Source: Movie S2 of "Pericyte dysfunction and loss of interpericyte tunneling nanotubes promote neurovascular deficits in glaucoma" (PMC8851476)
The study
The authors raise the pressure in one eye of adult mice by injecting magnetic microbeads into the anterior chamber (ocular hypertension, a glaucoma model; sham eyes get saline). They then image the retina of living, anaesthetised mice by two-photon microscopy to study capillaries, pericytes and nearby neurons.

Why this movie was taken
It is one of three examples of how flow was measured in single retinal capillaries: sham, 2 weeks and 3 weeks after microbead injection. This is the 2-week eye, as the yellow label says. Green is a fluorescent dye in the plasma (a dextran injected into the tail vein; FITC-dextran is likely from the colour). Red blood cells do not take up the dye, so they appear as dark shadows in the green. There is a single panel. The red number is the authors' running count of red blood cells passing a set location. The printed clock runs from 0.0 to 1.0 s; 40 frames per second, with some repeated frames in the file. The white scale bar is 5 µm. The mouse strain is not stated for this movie.

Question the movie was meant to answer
How many red blood cells pass along this capillary per second, and how do they move?

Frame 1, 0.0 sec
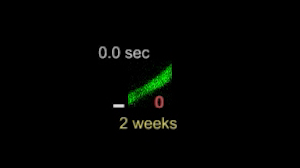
This is a single capillary in the retina of a living mouse, two weeks after microbeads raised the pressure in that eye. Its wall is a thin endothelial tube which, in retina generally, is wrapped by pericytes; these can contract or relax and so set the local resistance to flow. Neither cell type is labelled here: the dextran marks only the plasma, so the signal outlines the open lumen. Red blood cells exclude the dye and should pass as dark shadows. In capillaries this narrow they normally deform and travel in single file, with plasma between them, delivering oxygen to retinal neurons that hold little reserve. Counting shadows past a fixed point therefore measures red cell supply, which can fall or become irregular even while plasma fills the vessel.

At the start, the lumen is open and filled with plasma along the roughly 25 µm in view, and about 4–5 µm wide, with no obvious pinch. Plasma signal is somewhat weaker toward the lower end, but it still fills the lumen there at more than half the strength seen farther along, so no red cell is blocking it; the lumen is probably a little narrower, or slightly out of the focal plane. The count is zero, and neither speed nor direction of flow can yet be read.

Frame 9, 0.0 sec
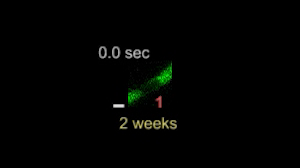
A first red blood cell has been carried into this stretch of capillary, most likely from the lower end toward the upper end. Its shadow first darkens the lower third, then lies mid-segment with plasma signal restored behind it, and the authors' count goes from zero to one. The leading edge advances about 7 µm in one 25 ms recording step, suggesting roughly 0.28 mm/s; one step makes this a rough figure, and aliasing cannot be excluded.

The shadow is about 9–10 µm long and spans nearly the whole lumen. An undeformed mouse red cell is about 6.7 µm across (PMC6516827), so this is probably one cell drawn out to fit, lengthened a little by blur, though two closely packed cells could look similar. The faint signal left around it may be a thin plasma layer at the wall or out-of-focus dye. So this capillary is perfused two weeks after bead injection.

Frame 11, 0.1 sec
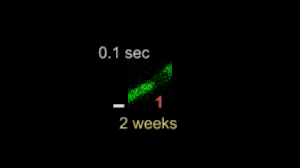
The same red cell is being pushed on toward the upper end of the capillary, with plasma filling in behind it. Its rear edge has advanced about 7 µm in one 25 ms recording step while the count stays at one, a speed close to 0.27 mm/s. A second step of similar size in the same direction strengthens the earlier reading of direction and speed, though it cannot exclude aliasing.

The front has gained slightly less ground, about 5 µm, and slants across the lumen, with more plasma along one wall. The cell may be tilting or shortening as it travels, from about 9.5 to 8 µm, but its dim, noisy front edge makes this uncertain.

Behind it, plasma signal runs unbroken for about 13 µm to the lower end, so no second cell follows closely. Such gaps matter because plasma carries little oxygen; local supply depends on how often red cells arrive as well as how fast they move.

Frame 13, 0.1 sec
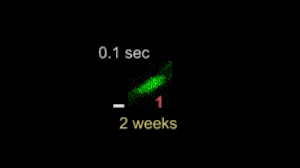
A second red cell is now entering from the lower end while the first leaves at the upper end, so this capillary is carrying red cells one after another, separated by plasma. The first cell's rear edge has moved on by about 6 µm, its front is out of view, and plasma signal at the upper end has fallen. At the lower end, a new shadow about 4–5 µm long has replaced plasma that was strong one step earlier. The count stays at one, probably because this cell has not yet reached the counting point.

The plug of plasma between the two cells is about 14 µm long. Its leading end moved with the first cell; its trailing end was out of view one step earlier, but must have come in by at least 4–5 µm, as expected when red cells nearly fill the lumen and push plasma along at their own speed. This supports roughly 0.2–0.25 mm/s and makes aliasing less likely. At this speed the second cell would trail the first by roughly 0.1 s; one spacing cannot give the red cell supply.

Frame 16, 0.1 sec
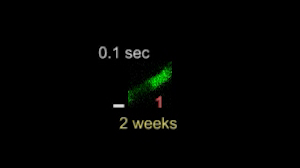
The second red cell is being carried fully into this stretch of capillary, and fresh plasma is starting to appear behind it. Its front has advanced about 6–7 µm, or roughly 0.25 mm/s if this is one 25 ms recording step. It is moving about as fast as the first cell did, so there is no sign yet of flow slowing or pausing.

The second shadow is about 9–10 µm long, slightly longer than the first. It is probably one red cell drawn out in the narrow lumen, though its blurred ends could hide two cells close together. The count remains at one, which fits a counting point farther along, near where the first cell was scored.

Ahead of it, the plasma plug has reached the upper end, leaving only a dim patch where the first cell's tail may still be exiting. The plug's front seems to have gained less ground than its rear, but the curve and cropped edge of the vessel make this uncertain.

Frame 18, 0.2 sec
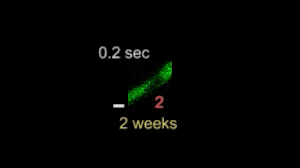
The second red cell has been carried to mid-segment and scored, taking the authors' count to two, while plasma refills the lumen behind it. Its front has advanced about 6 µm and its rear about 8–9 µm in one 25 ms step, so it keeps roughly the first cell's speed, near 0.25–0.3 mm/s, while its rear catches up. The plasma now filling the upper end shows that the first cell has left.

The shadow has shortened from about 10 to 7–8 µm, and both ends slant: plasma runs along one wall behind the cell and along the opposite wall ahead of it. The cell is therefore probably tilted across the lumen, deforming as plasma moves past its edges. Its compact shape also favours one cell over the closely packed pair considered earlier.

The two counts fall about 0.1 s apart, matching the delay predicted from spacing and speed. That is a momentary pace near 10 cells per second, not yet a rate. Plasma runs unbroken for 8–10 µm behind, with no third cell in view.

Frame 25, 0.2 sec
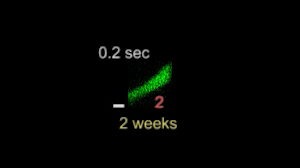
The second red cell is carried out through the upper end and no third follows, leaving this stretch filled almost end to end with plasma. Over what are probably three 25 ms steps, the plasma behind the cell advances about 5 µm, then 4–5 µm, then fills most of the remaining upper end. Flow therefore continues near 0.2 mm/s, with no clear stall or reversal.

The unbroken plasma now spans at least 20 µm, longer than the 13 µm plug between the first two cells, so red cells are unevenly spaced here. Even if a third is just out of view, at this speed it would probably be scored at least 0.13 s after the second, so the momentary pace of 10 per second is not being sustained. The gap probably reflects how red cells are shared at upstream branches, as in capillaries generally; one gap does not show an effect of pressure.

The lower end is slightly dimmer, but too weakly to signal a new cell.

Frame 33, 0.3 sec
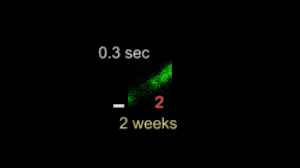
A third red cell has been pushed in from the lower end, ending the long plasma gap, and fresh plasma is already starting to appear behind it. Over three 25 ms steps, it shows first as a fading at the lower end, then its front advances about 4–5 µm in each of the next two steps. That is roughly 0.18 mm/s. The first two cells' fronts covered 5–7 µm per step, so flow has slowed by perhaps a third, without stopping.

Its shadow is about 10–11 µm long, like the second cell at the same place, and probably a single deformed cell, with blurred ends. The plasma plug ahead was probably about 25 µm, nearly twice the first gap. Both the wider spacing and the slower flow therefore delay this cell: uneven sharing of cells upstream and a change in speed each contribute to the irregular supply.

The count remains two, so this cell will be scored at least 0.15 s after the second. The slight dimming dismissed earlier may have been its approaching front.

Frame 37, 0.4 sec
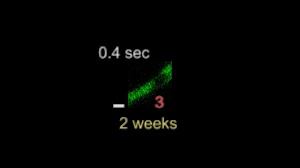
The third red cell has been carried through mid-segment and scored, taking the count to three, while plasma refills the lumen behind it. Over two 25 ms steps, its rear edge advances about 7 µm, then 4 µm, and its front about 4, then 3–4 µm. The front is thus moving at roughly 0.15 mm/s, still forward without a pause but clearly slower than for the first two cells.

The shadow shortens from about 11 to 7–8 µm, and dim plasma appears along one wall beside its leading part. The second cell also shortened around here. The filled lumen seen just before this cell arrived widens along the way from about 3.5 to nearly 5 µm, so a red cell of fixed volume has room to become shorter and broader, and its front should slow; tilting may add to this.

The third count comes about 0.17 s after the second, as the long plasma gap predicted, against 0.1 s between the first two. Those intervals average about 7 cells per second, still provisional. About 12 µm of unbroken plasma trails behind, with no fourth cell in view.

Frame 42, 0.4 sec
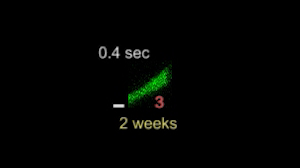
The third red cell is being carried out through the upper end, and no fourth follows, so plasma again fills most of this capillary. The cell's leading part dims the plasma at the upper end, and its rear edge advances about 4–5 µm in each of two 25 ms steps. That is roughly 0.18 mm/s, still below the pace of the first two cells on their way to mid-segment, with no stall or reversal. Flow has therefore slowed modestly for the whole passage of this cell, about 0.15 s, perhaps from changing pressure or resistance elsewhere in the network, which nothing here reports.

Unbroken plasma behind the cell now spans about 20 µm. At this pace, a fourth cell would probably be scored no sooner than about 0.15 s after the third, another long gap in red cell supply. The lower end looks slightly thinner, but too weakly to show an approaching cell or a narrowing lumen.

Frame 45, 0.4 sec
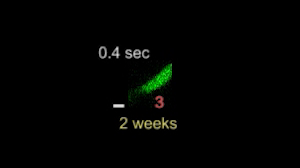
A fourth red cell is now being pushed in from the lower end, closing the gap behind the third, which has left or nearly left through the upper end. The newcomer's shadow has replaced the dye across nearly the whole lumen for about 7 µm, where plasma was strong one step earlier. It is probably one deformed cell, but its rear is unclear and a closely packed pair is possible. The count stays at three, so it has not reached the counting point.

The cell's front has advanced at least 7 µm in one 25 ms step, so flow is at least about 0.28 mm/s, back at the pace of the first two cells. The slow spell around the third cell has therefore ended within a single step, and my forecast of at least 0.15 s between the third and fourth counts now looks too long. The plasma plug ahead is about 20 µm long, so spacing remains uneven.

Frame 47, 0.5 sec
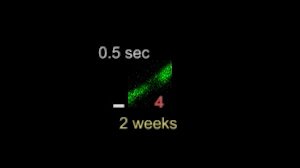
The fourth red cell has been swept to mid-segment and scored, taking the count to four, while plasma refills the capillary behind it. Its front has advanced about 9 µm in one 25 ms step and its rear at least as far. The speed is about 0.35 mm/s, the fastest so far and roughly twice that of the third cell, so flow is clearly not failing. Speed probably varies with heartbeat pressure or resistance elsewhere in the network; this segment cannot show which.

The shadow is now about 6–7 µm long, favouring one compact cell over a close pair. The plasma behind it, about 9–10 µm long, is dimmer and hugs one wall nearest the cell, so part of the cell may trail along the opposite wall.

The fourth count follows the third by roughly 0.12 s, so my longer forecast was wrong. The three intervals average about 7–8 cells per second, with uneven spacing and no fifth cell clearly in view.

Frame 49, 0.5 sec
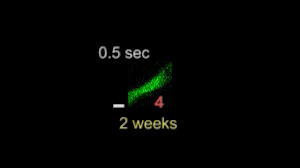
The fourth red cell is being carried out through the upper end, and plasma refills the capillary behind it. Its rear edge has advanced about 10 µm in one 25 ms step, or up to 0.4 mm/s, though a rear that catches up as the cell shortens could inflate this. A second large step in a row makes the rise in speed since the third cell real rather than edge blur, though its cause cannot be seen here.

The plasma behind is now bright and fills the lumen where it was dim and hugged one wall, which suggests that part of the cell had been trailing there. At the upper end, faint dye flanks the shadow on both sides, so the cell may now lie nearer the vessel's centre, with a thin plasma layer around it.

The count stays at four. Unbroken plasma spans at least 18 µm, with no fifth cell in view, so at this speed the next count should come no sooner than about 0.08 s after the fourth.

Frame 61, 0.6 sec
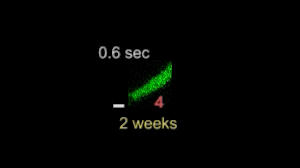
The fourth red cell has left through the upper end, and this capillary has then carried only plasma for roughly 0.1 s, its longest stretch yet without a red cell. Plasma fills the whole segment without a pinch until the last step, when the dye drops sharply over about 1–2 µm at the lower end, probably the front of a fifth red cell.

Uniform plasma carries no marker of motion, so speed cannot be read during the gap. If flow held at 0.2–0.3 mm/s, some 45–55 µm of plasma separates the two cells; a brief slowing or pause would shorten that estimate and cannot be excluded. Uneven sharing of red cells at an upstream branch remains the simpler explanation.

The count stays at four, so the next interval will probably approach 0.2 s, pulling the average down to 6–7 cells per second. Red cell delivery thus lapses here even while the lumen stays open.

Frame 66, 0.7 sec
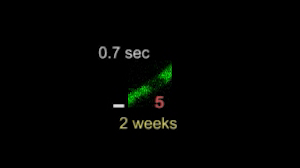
The fifth red cell has been swept in and scored, and plasma already follows about 10–11 µm behind it with no sixth cell in view. Its front advances about 8 µm, then 8–9 µm, in two 25 ms steps, or roughly 0.33 mm/s. That is close to the fourth cell's pace, so flow was equally brisk on either side of the long gap. A pause within it now looks less likely, though still unseen, and the plasma column was probably at the longer end of my estimate, near 55 µm.

The shadow shrinks from at least 8–9 µm to about 7 µm as its rear gains more ground than its front. It is probably one cell compacting or tilting here, as earlier cells seemed to; plasma ahead reaches farther back along one wall.

The fifth count follows the fourth by roughly 0.2 s, as forecast. Four intervals now average about 6–7 cells per second: irregular supply despite continuing flow.

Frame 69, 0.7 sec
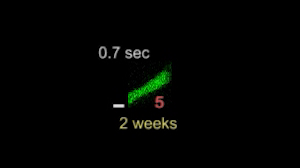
The fifth red cell is being pushed out through the upper end, and plasma again fills the capillary behind it from wall to wall. Its rear edge has advanced about 11 µm in one 25 ms step, leaving only dim dye over the last 2–3 µm, where its trailing part probably still displaces plasma. Taken alone, that is about 0.44 mm/s, above the fourth cell's fastest step. With the front out of view, a rear that is still catching up as the cell compacts would exaggerate the speed, so the 0.33 mm/s read from its front is the safer figure.

The count stays at five, and about 20 µm of unbroken plasma follows with no sixth cell in view. Even at this brisk pace, the next count should come no sooner than about 0.07 s after the fifth. The refilled lumen shows no pinch, so the cell's passage left no local obstruction.

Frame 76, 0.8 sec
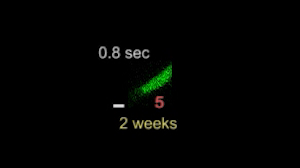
A sixth red cell is now being pushed in from the lower end, after the fifth has left and plasma alone has filled this capillary for about two 25 ms steps. The new shadow covers the lowest 6–7 µm, where dye was strong one step earlier, so its front has moved at least that far, at about 0.25–0.3 mm/s or more. Flow therefore stays brisk, and the fifth cell's apparent 0.44 mm/s was probably partly its rear catching up.

Only sparse dye remains within the shadow, so the cell nearly fills the lumen. Its rear is out of view, so a close pair cannot be excluded.

The plasma ahead was probably about 35 µm long, shorter than the last gap but longer than the first. The count is still five; the sixth will probably be scored roughly 0.12–0.15 s after the fifth, keeping the average near 6–7 cells per second, with uneven spacing.

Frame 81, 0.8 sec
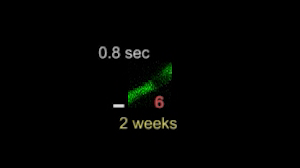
The sixth red cell has been swept through mid-segment and scored, taking the count to six, while plasma refills the capillary behind it. Its front advances about 7 µm in each of two 25 ms steps, or roughly 0.28 mm/s, but its rear gains about 9 µm in the second step. The cell therefore compacts from about 10 to 8 µm as it nears the upper end, as others did here, so its rear alone would overstate speed. Now that both ends have been seen, one cell is more likely than the close pair I left open.

Plasma ahead of it is dimmer along one wall, so the cell is probably tilted, with part of it reaching forward there.

The sixth count follows the fifth by roughly 0.12 s, as forecast, and five intervals now average about 7 cells per second. Some 12 µm of plasma follows with no seventh cell in view, so this capillary remains perfused but unevenly supplied.

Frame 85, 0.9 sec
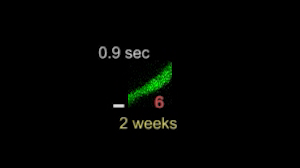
The sixth red cell is carried out through the upper end, and plasma refills this capillary behind it. Its rear edge advances about 7–8 µm in what is probably one 25 ms step, or roughly 0.3 mm/s. In that step the cell displaces nearly all the dye from the last few micrometres of the segment; in the next, plasma fills that space. The cell's front is out of view, so further compaction could still inflate this speed, but flow shows no stall or reversal.

About 25 µm of unbroken plasma now spans the segment. The dye column is slightly thinner at the lower end, but similar thinning earlier did not reliably announce a cell, and it is too weak to show a narrowing wall.

The count stays at six. At this speed a seventh cell would probably be scored no sooner than about 0.1 s after the sixth, leaving room for perhaps one more before the second ends. Supply would then be about 6–7 cells per second, with the lumen open throughout.

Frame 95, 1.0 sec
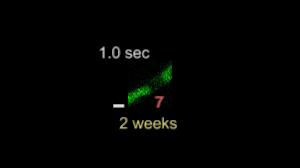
A seventh red cell has been swept through mid-segment and scored, bringing supply in this capillary to seven cells in the one-second count. Plasma alone first fills the segment for about 0.05 s; the cell's shadow then covers the lowest 9 µm, and its front advances another 9 µm in one 25 ms step, or roughly 0.37 mm/s. The earlier slight thinning of the dye column was again no sign of a narrowing lumen.

The shadow goes from at least 9 to about 8 µm, again suggesting one cell compacting or tilting here. About 10 µm of plasma follows, with no eighth cell in view.

The seventh count trails the sixth by roughly 0.17 s. Across the movie, cells passed in single file, always forward, with uneven gaps of about 0.1–0.2 s. Upstream sharing of cells probably sets most of those gaps, with slower flow adding to the one before the third cell; whether raised pressure lowered supply needs the sham comparison.

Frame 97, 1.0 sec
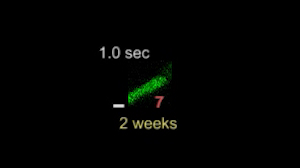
The seventh red cell is being pushed out through the upper end, and plasma refills the capillary behind it from wall to wall. Its rear edge advances about 8 µm in what is probably one 25 ms step, or roughly 0.3 mm/s, so flow is still brisk and forward as the recorded second closes. Only faint dye remains around the cell at the upper end, probably a thin plasma layer or out-of-focus signal. Its front is out of view, so compaction could inflate this speed.

The count stays at seven, and about 18 µm of unbroken plasma follows, so no eighth cell could be scored for at least about 0.05 s. Because only seven unevenly spaced cells were sampled, where the one-second window happens to start could change the count by about one. The open lumen here does not reveal pericyte tone, which may set resistance beyond this segment.

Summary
This retinal capillary carries red cells in single file through an open lumen, two weeks after microbead injection. Plasma labelled with dextran fills a lumen that widens from about 3.7 µm where cells enter, at the lower end, to about 4.7 µm where they leave. Each red cell displaces most of the dye as a shadow about 10 µm long on entry and 7–8 µm farther on, and plasma refills the lumen behind it.

Cells are scored at about 0.07, 0.17, 0.35, 0.47, 0.67, 0.80 and 0.97 s. Speed begins near 0.25–0.28 mm/s, falls to about 0.17 mm/s while the third cell passes (roughly 0.28–0.42 s), then rises abruptly and is mostly 0.28–0.37 mm/s. The longest gap, 0.2 s, precedes the fifth cell. I saw no reversal, stall or pinch, although motion is unreadable when only plasma is in view. Supply therefore lapses repeatedly in an open vessel.

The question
Seven red cells pass in one second, always forward, singly and unevenly spaced by 0.1–0.2 s. The movie answers this clearly for this capillary and this second: the authors' count and the shadows agree for every cell. Aliasing is unlikely, because isolated cells with irregular gaps advance by similar distances over successive 25 ms steps.

Speed is answered fairly well from the cells' fronts, about 0.17–0.37 mm/s; rear edges overstate it because cells shorten. With so few cells, the window's start could change the count by about one. The authors' sham example counts 13 in one second, and their 3-week example 14 in 4.7 s with none scored for the first 1.7 s. That order fits falling supply, but one capillary per condition cannot prove it.

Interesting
1. Red cells are sparse. Seven per second at 0.25–0.3 mm/s gives about one per 35–43 µm; assuming a mouse red cell volume near 50 fL, tube haematocrit would be only about 10%. Other methods report 83 ± 17 cells per second in healthy mouse retinal capillaries, with 10 or fewer in under 1% of them (PMC10266089). The sham example is also far below that, so choice of vessel, anaesthesia or slow imaging may matter. Confidence is high for sparseness, low for the percentage and cause; line scans across upstream branches, with systemic haematocrit, would test it.

2. The cells followed from entry to mid-segment shorten by about a fifth to a third where the lumen widens. The match in size suggests a cell of fixed volume becoming shorter and broader, with tilt adding to it. Whether the narrower part reflects pericyte tone, vessel shape or focus is unknown. Confidence is high that the shortening recurs, moderate for the widening; three-dimensional imaging with labelled pericytes would help.

3. Flow dips to about half its later speed around the third cell, then recovers within one step. The dip lasts about 0.15 s, within one heartbeat of an anaesthetised mouse (about 218 per minute in PMC6516827). Heartbeat, resistance elsewhere or a cell briefly lodged upstream could each explain it. Confidence is high for the dip, low for cause; longer line scans with an electrocardiogram and pericyte calcium imaging could separate these.

